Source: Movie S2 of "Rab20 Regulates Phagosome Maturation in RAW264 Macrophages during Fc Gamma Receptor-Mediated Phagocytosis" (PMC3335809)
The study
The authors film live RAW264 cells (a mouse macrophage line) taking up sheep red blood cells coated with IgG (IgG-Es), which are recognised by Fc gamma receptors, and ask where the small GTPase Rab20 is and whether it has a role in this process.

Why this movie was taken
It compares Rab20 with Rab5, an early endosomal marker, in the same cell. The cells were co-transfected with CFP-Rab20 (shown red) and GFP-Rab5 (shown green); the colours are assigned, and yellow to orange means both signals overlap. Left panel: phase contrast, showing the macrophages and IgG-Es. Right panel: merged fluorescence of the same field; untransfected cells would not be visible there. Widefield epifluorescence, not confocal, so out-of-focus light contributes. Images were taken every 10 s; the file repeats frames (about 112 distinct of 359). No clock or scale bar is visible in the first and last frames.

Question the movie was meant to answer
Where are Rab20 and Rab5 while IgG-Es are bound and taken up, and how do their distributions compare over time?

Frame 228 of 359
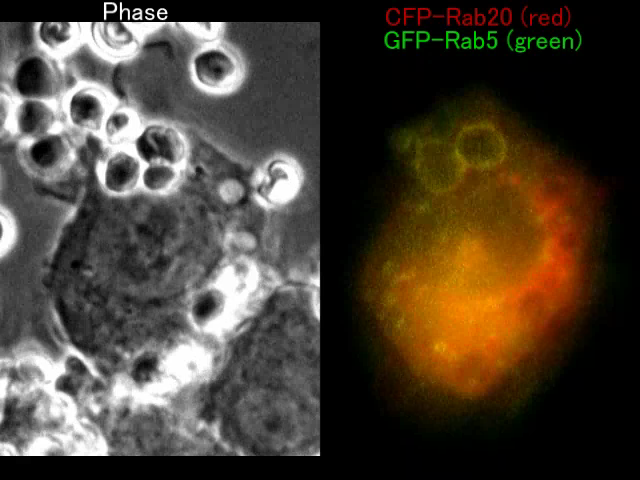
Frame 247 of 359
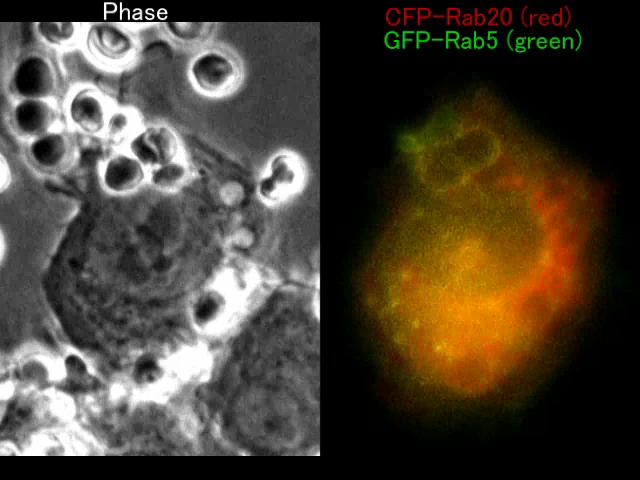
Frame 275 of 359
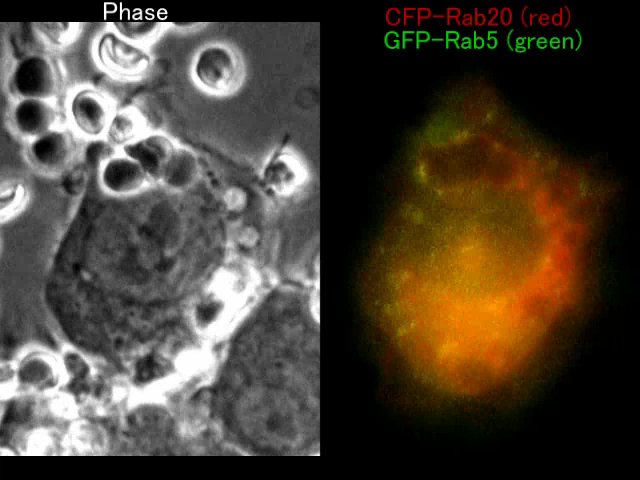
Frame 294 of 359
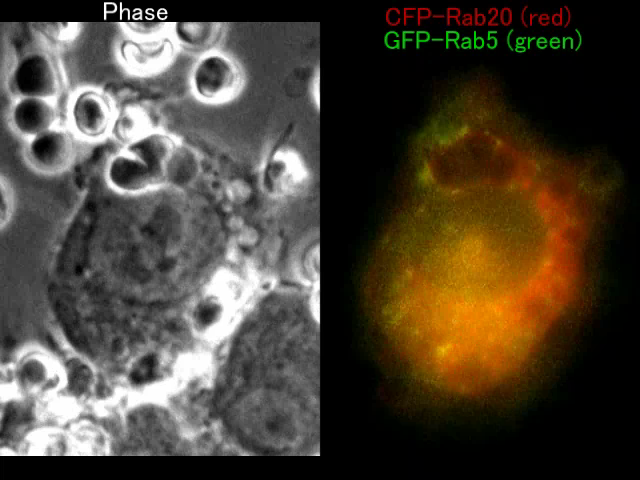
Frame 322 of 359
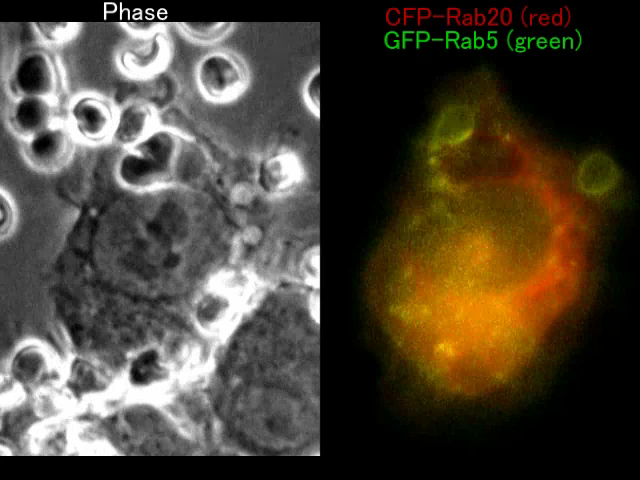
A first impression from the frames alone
The first phagosome pair loses Rab5 while Rab20 still borders it. Seen: rims carrying both Rabs around the pair (frames 161-232) lose Rab5 to arcs and patches by about 262-294, while Rab20 still outlines the hollow. Later, fresh Rab5-rich rims stand next to this Rab5-poor older hollow in the same images (322-353). This acts as an internal control against bleaching, exposure or focus explaining the loss. Known: Rab5 is normally a transient early phagosome marker. Inference: Rab20 spans the stage after Rab5, so it could act across the early-to-late switch rather than only in the Rab5 stage. Rab20-rich cytoplasm around the deeper hollow weakens the membrane claim.

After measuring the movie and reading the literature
Rab20 outlasts Rab5 on engulfed red cells
In one macrophage, the early marker Rab5 leaves the membrane around swallowed antibody-coated red cells while a weaker Rab20 outline remains, which is exactly what the source paper already reports from this same cell.

What this one movie cannot test should be said first. There is no soluble marker, no confocal section and no Rab7 in this cell. It can show where the two proteins are, not what Rab20 does.

The observation is real and already published. Two IgG-coated red cells become outlined by both Rab5 and Rab20, and then Rab5 leaves most of the border while Rab20 stays. Measured against neighbouring cytoplasm, Rab5 falls from 0.76 at frame 189 to 0.20 at 283 and about zero from 293 onward. Rab20 goes from a peak of 0.39 to 0.14-0.27. This is one compartment outline in one cell. In the same late images, two of two newer phagosomes have strong Rab5 rims (0.62-1.27), and total green is steady. Bleaching, exposure and scaling are thus poor explanations. The film has 38 true time points, about 6 min.

The late Rab20 outline is weak. On the border facing the nucleus its excess is 0.06-0.14, and at frame 350 the interval includes zero. Some Rab5 also remains in patches. The first reader's caution about Rab20-rich cytoplasm was justified, although the Rab20 panel in Figure 2 shows a line there at 6 min.

Figure 2 of the paper is this cell, and its title is this finding. Figure S2 plots the averaged order, Rab5 before Rab20. The idea that Rab20 works in maturation is the authors' own. It remains contested: PMC4004979 found that Rab20 prolongs the Rab5 stage, through Rabex-5. Nothing in the submitted finding is left as new.

I followed one extra lead. The wall between the two red cells fades between frames 236 and 255, and the wall towards the older, Rab5-poor one between 274 and 283, just before Rab5 reaches background. Figure 2 goes from two arrows to one without comment. This could be fusion, as described for Dictyostelium macropinosomes. Checks weakened it. The pair's wall stays at 0.14-0.34 (Rab20) and 0.25-0.57 (Rab5) above lumen, compared with 0.02-0.21 where no wall exists. A touching pair in Movie S1 that keeps two rims reaches 0.24 in Rab20. Rab5 was also falling before the second event. Fusion, and any role in Rab5 loss, is therefore unproved.

Verdict: confirmed, ordinary, in the source paper. A single-phagosome confocal film with a soluble marker would settle the weak late Rab20 rim and the possible merging.

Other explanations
1. Bleaching, exposure or scaling (under 0.03): against, flat cell signal and bright new Rab5 rims in the same frames.
2. Focus or depth as the full cause (about 0.1): for, the hollow deepens and Rab20 contrast also halves; against, Rab20 stays outlined where Rab5 is flat.
3. Late Rab20 border is only a cytoplasmic edge (about 0.15): for, weak excess and the 350 interval; against, a local maximum at 293-321 and a line round the hollow in the Rab20 panel of Fig. 2. Needs a soluble protein; not available.
4. Bleed-through (under 0.05): Methods report none through the other filter set, and patterns separate.
5. Fusion among the phagosomes contributing to Rab5 loss (about 0.15). For: both walls weaken, and Rab5 is at background 10-20 s after the second. Against: the wall between the pair stays above the wall-free level, 0.14-0.34 / 0.25-0.57 against 0.02-0.21; the unfused S1 pair falls as low as 0.24 in Rab20, so fading does not prove fusion; Rab5 was already falling before the second event; walls would also fade if Rab5 simply left. Overlap in depth not excluded.

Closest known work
Nearest: PMC3335809 (source, opened): same movie, same observation, same interpretation. Nothing of the submitted finding is left as new.
PMC4004979 (opened by passages): live RAW264.7 phagosomes; Rab20 interacts with Rabex-5 and extends Rab5a by about 20 min. Same proteins; differs by making Rab20 a prolonger of the Rab5 stage, and notes conflict with the source's T19N results.
PMC5432432 (opened by passages): Rab20 vesicles fuse with Rab20-positive mycobacterial phagosomes; different cargo, not phagosome-phagosome fusion.
PMC8980073 (opened by passages): Dictyostelium early and late macropinosomes fuse during Rab5-to-Rab7 conversion; closest to rival 5, different organism and compartment.
PMC2726762 (abstract only): Rab21 between Rab5 and Rab7 on macropinosomes.

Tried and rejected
Merging of three phagosomes as an established fact: withdrawn after checks, because a wall remains above the wall-free level and an unfused S1 pair overlaps it in Rab20 (0.24-0.55 over frames 381-685). First contour fell inside the pair at 255-264; replaced by tilted ellipses checked by overlay. Rim minus lumen and green-to-red ratio rejected as measures of rim. Phase grey level at the held red cell confounded by its halo. Searches for phagosome-phagosome fusion gave no direct match, which does not show absence.

